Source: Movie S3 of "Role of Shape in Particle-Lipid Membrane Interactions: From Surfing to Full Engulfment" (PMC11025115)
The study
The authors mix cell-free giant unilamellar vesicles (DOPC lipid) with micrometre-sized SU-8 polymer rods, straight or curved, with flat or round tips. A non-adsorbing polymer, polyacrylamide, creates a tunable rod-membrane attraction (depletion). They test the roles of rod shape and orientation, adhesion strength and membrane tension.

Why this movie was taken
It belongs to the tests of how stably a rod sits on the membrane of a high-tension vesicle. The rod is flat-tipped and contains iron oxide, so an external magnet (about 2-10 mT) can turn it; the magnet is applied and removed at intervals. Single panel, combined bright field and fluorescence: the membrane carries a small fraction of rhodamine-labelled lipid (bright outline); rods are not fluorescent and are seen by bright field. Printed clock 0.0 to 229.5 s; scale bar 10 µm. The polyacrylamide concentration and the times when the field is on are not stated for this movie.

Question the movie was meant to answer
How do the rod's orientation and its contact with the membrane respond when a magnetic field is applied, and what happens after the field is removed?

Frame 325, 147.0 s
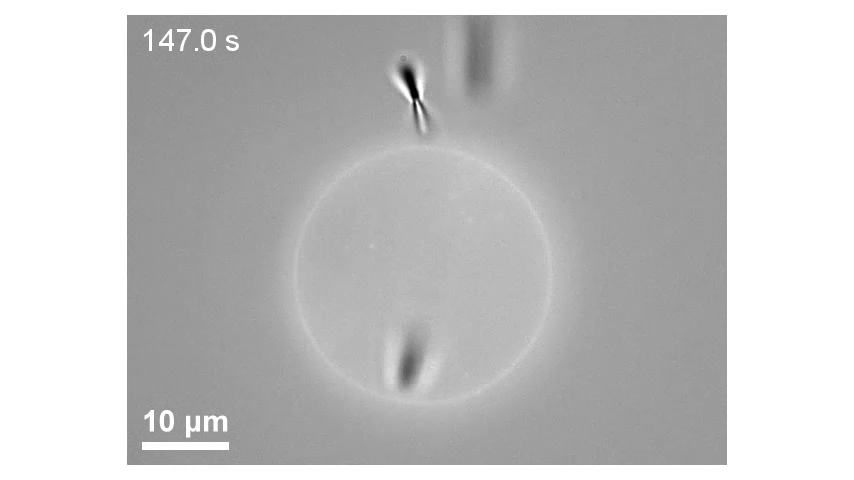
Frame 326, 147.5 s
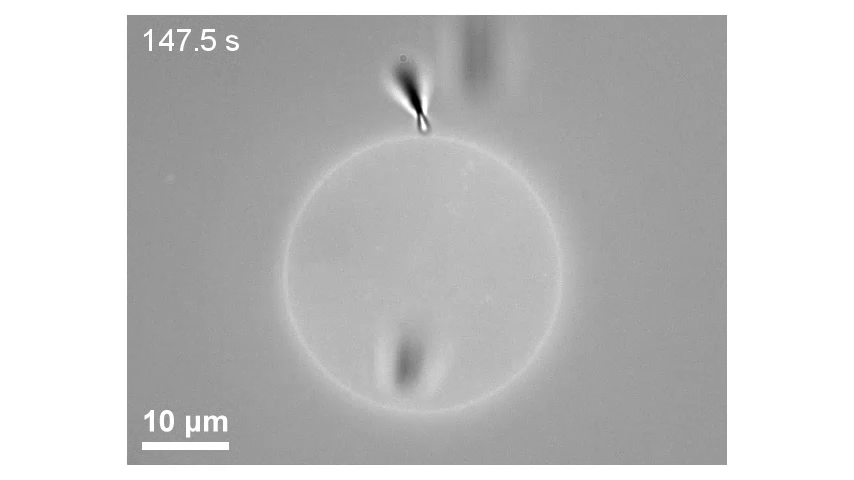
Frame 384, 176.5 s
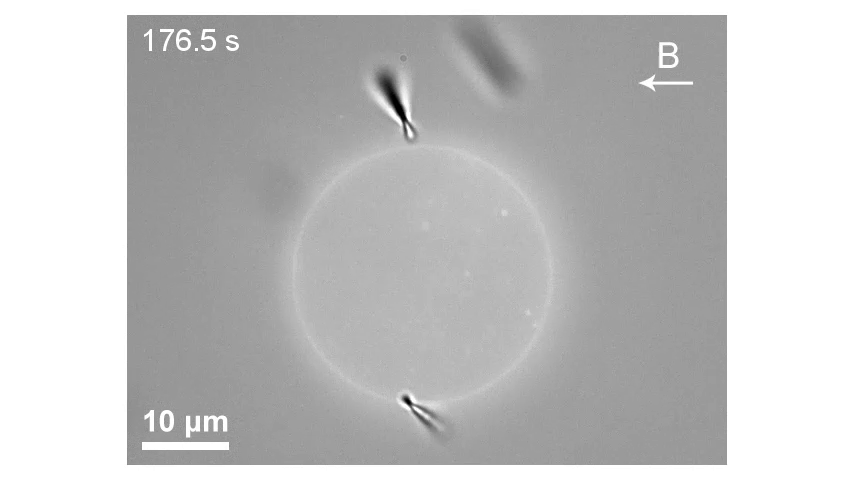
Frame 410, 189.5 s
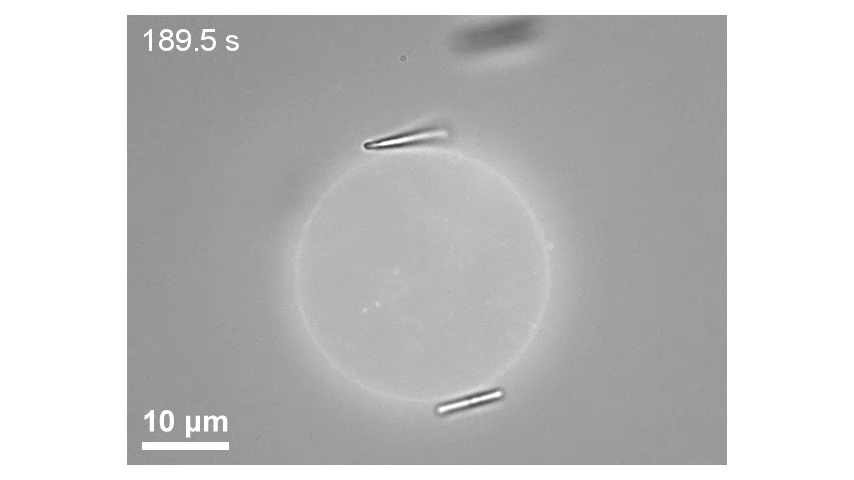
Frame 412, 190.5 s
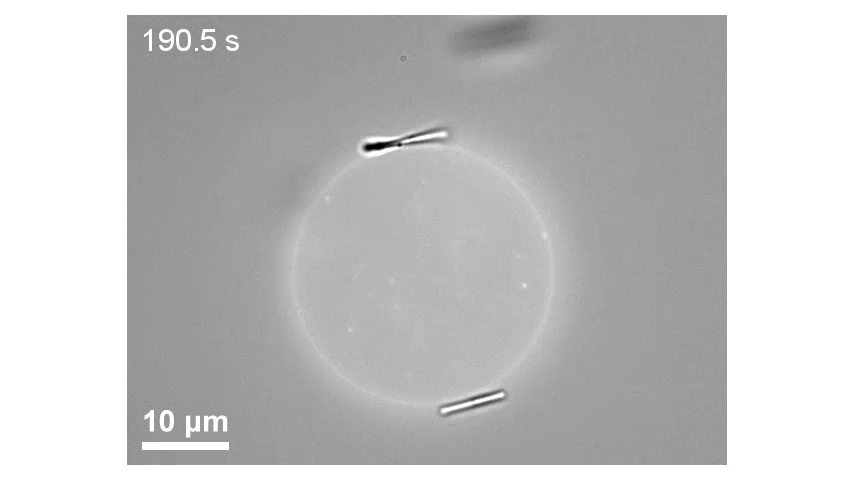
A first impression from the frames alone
The second rod abruptly changes its place or contact mode before any field arrow is drawn. Seen: at 170.0 s (frame 371) the second rod is a dark blur inside the outline. By 176.5 s (frame 384) the vesicle section is almost the same width (about 30 µm), but the rod is sharp with its inner end on the outline and its body pointing outward. The notes time the move to about 170.5-174.5 s, before the arrow (176.5 s) and before the third rod turns (176.0 s). By 183.5 s the rod lies nearly tangent. Inference: refocusing alone does not explain this. Either the rod slid about one rod length along the fluid bilayer while lying on it, or it went from side contact to tip contact and the fourth field then laid it down. The second reading would be an exception to the rule that contact changes only while a field is drawn. A sliding move toward the equator could be a magnetic gradient pull from an approaching magnet, since the third rod shows no torque yet.

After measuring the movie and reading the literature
Side-lying rod slides up vesicle before arrow
In one event, before the magnet arrow is drawn, a rod lying sideways on a vesicle climbs about 10 micrometres along its surface without standing on its tip, probably because the approaching magnet was already pulling on it.

The cause of this move cannot be tested here: the movie has no field log and no no-magnet control. What follows is one rod, one vesicle, and one of four field episodes.

The move is real. Rod 2 lies under the lower half of the vesicle, below the focal plane, until 170 s. Between 170.5 and 175.0 s its image moves outward by 57 px (about 6.5 µm), with only a brief focus change at 173 s. None of 309 comparable windows exceeds 15.7 px. On the sphere this is a slide of about 10 µm and a climb of about 7 µm. The arrow appears at 176.5 s.

Contact type appears unchanged. As a rod crosses the focal plane, its in-focus point stays on the outline if it lies on its side and moves outside if it stands on its tip. For rod 2 it is within 1 µm of the outline in 13 of 13 frames (376-388). Tip-held rod 1 gives medians of 25-31 px (about 3 µm) outside, side-lying rod 1 2-4 px. The separation is not perfect: the lower quarter of one tip control overlaps rod 2's highest values, and values of about 20 px at frames 389-393 were set aside as detector failure because the whole rod is then bright. The body 'pointing outward' is best read as the upper end of a tangent rod in projection. The tip-contact exception is therefore not supported, and the first reader's sliding alternative is.

A magnet arriving before the arrow is the likeliest cause, by inference. Rod 3, off the vesicle, had stayed within about one degree; from 173.5 s it swings by several degrees per frame, comes nearer to focus, and then turns into the drawn direction. The first reader's statement that it shows nothing before 176.0 s is wrong. Another blurred object darkens from about 171 s. The vesicle does not shift, which argues against flow. Against this cause: rod 2 starts about 3 s before rod 3, the blob is unidentified, rod 2 does not sink back afterward, and before the other arrows no such climb is seen.

The paper says magnets set rod position and orientation, and that side-to-tip changes were seldom seen and never spontaneous; the event obeys that rule. Figure 1c ends before the fourth field, and the supplement gives no field times. Movies S1, S2 and S6 cannot test it. Searches found no report of magnetically driven sliding of a side-attached rod. It is a modest new instance of a known manipulation, and a warning that the fourth arrow may not mark the true start of the field.

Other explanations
(a) Side-to-tip flip, then laid down by the field: about 6%. For: the image looks like a cone with its body outward; some tip-control values overlap. Against: 13 of 13 in-focus points within 1 µm of the outline, while tip-held rod 1 has medians of about 3 µm.
(b) Refocus artefact: under 2%. For: focus shifts briefly at 377-378. Against: the move began at 372 at fixed section size, and no null window of 309 exceeds 15.7 px.
(c) Spontaneous slide or brief detachment and reattachment: about 10%. For: rod 2 moves first, and no field is shown. Against: steady one-way climb of about 6.5 px per frame against field-off step medians of 1.4-1.9 px, with other objects disturbed too.
(d) Flow or a knock: about 8%. For: it would move several objects. Against: the vesicle centre stays at about (422,275); rod 3 rotates onward into the arrow direction.

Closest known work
PMC11025115 (opened, source; nearest): same: magnetic repositioning and reorientation of rods on vesicles. Left as new: one untabulated event in which a side-attached rod slides about 10 µm before the annotated field while keeping side contact.
PMC9101053 (opened, passages only): partially engulfed Janus colloids on vesicles, rotation measured. Differs: spheres, contact forced by centrifugation, no magnetic pull in the passages read.
PMC8975244 (not opened, abstract opening only): gold nanorods adhered to vesicles and tracked; nanoscale and thermal.
PMC10214445 (not opened, abstract opening only): dumbbell wrapping pathways on vesicles.
Six searches returned no paper on a magnet dragging a side-adhered microrod along a vesicle; this covers only openly licensed titles and abstracts.

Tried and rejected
The first circle fit and rod 2 tracker locked on the halo and background and were replaced by a ridge fit and radial-profile subtraction. One script returned no output and was rerun. Treating the arrow as the true field-on time was doubted for the fourth episode because rod 3 is disturbed 3 s earlier; for arrows 2 and 3 rod 3 turns within about 1 s after the arrow, so the arrow is usually a fair marker, which counts somewhat against an early magnet. Rod 3 is an imperfect compass: nearly immobile between fields, probably resting on the glass. In-focus values after frame 388 were discarded as a detector failure and are reported above.

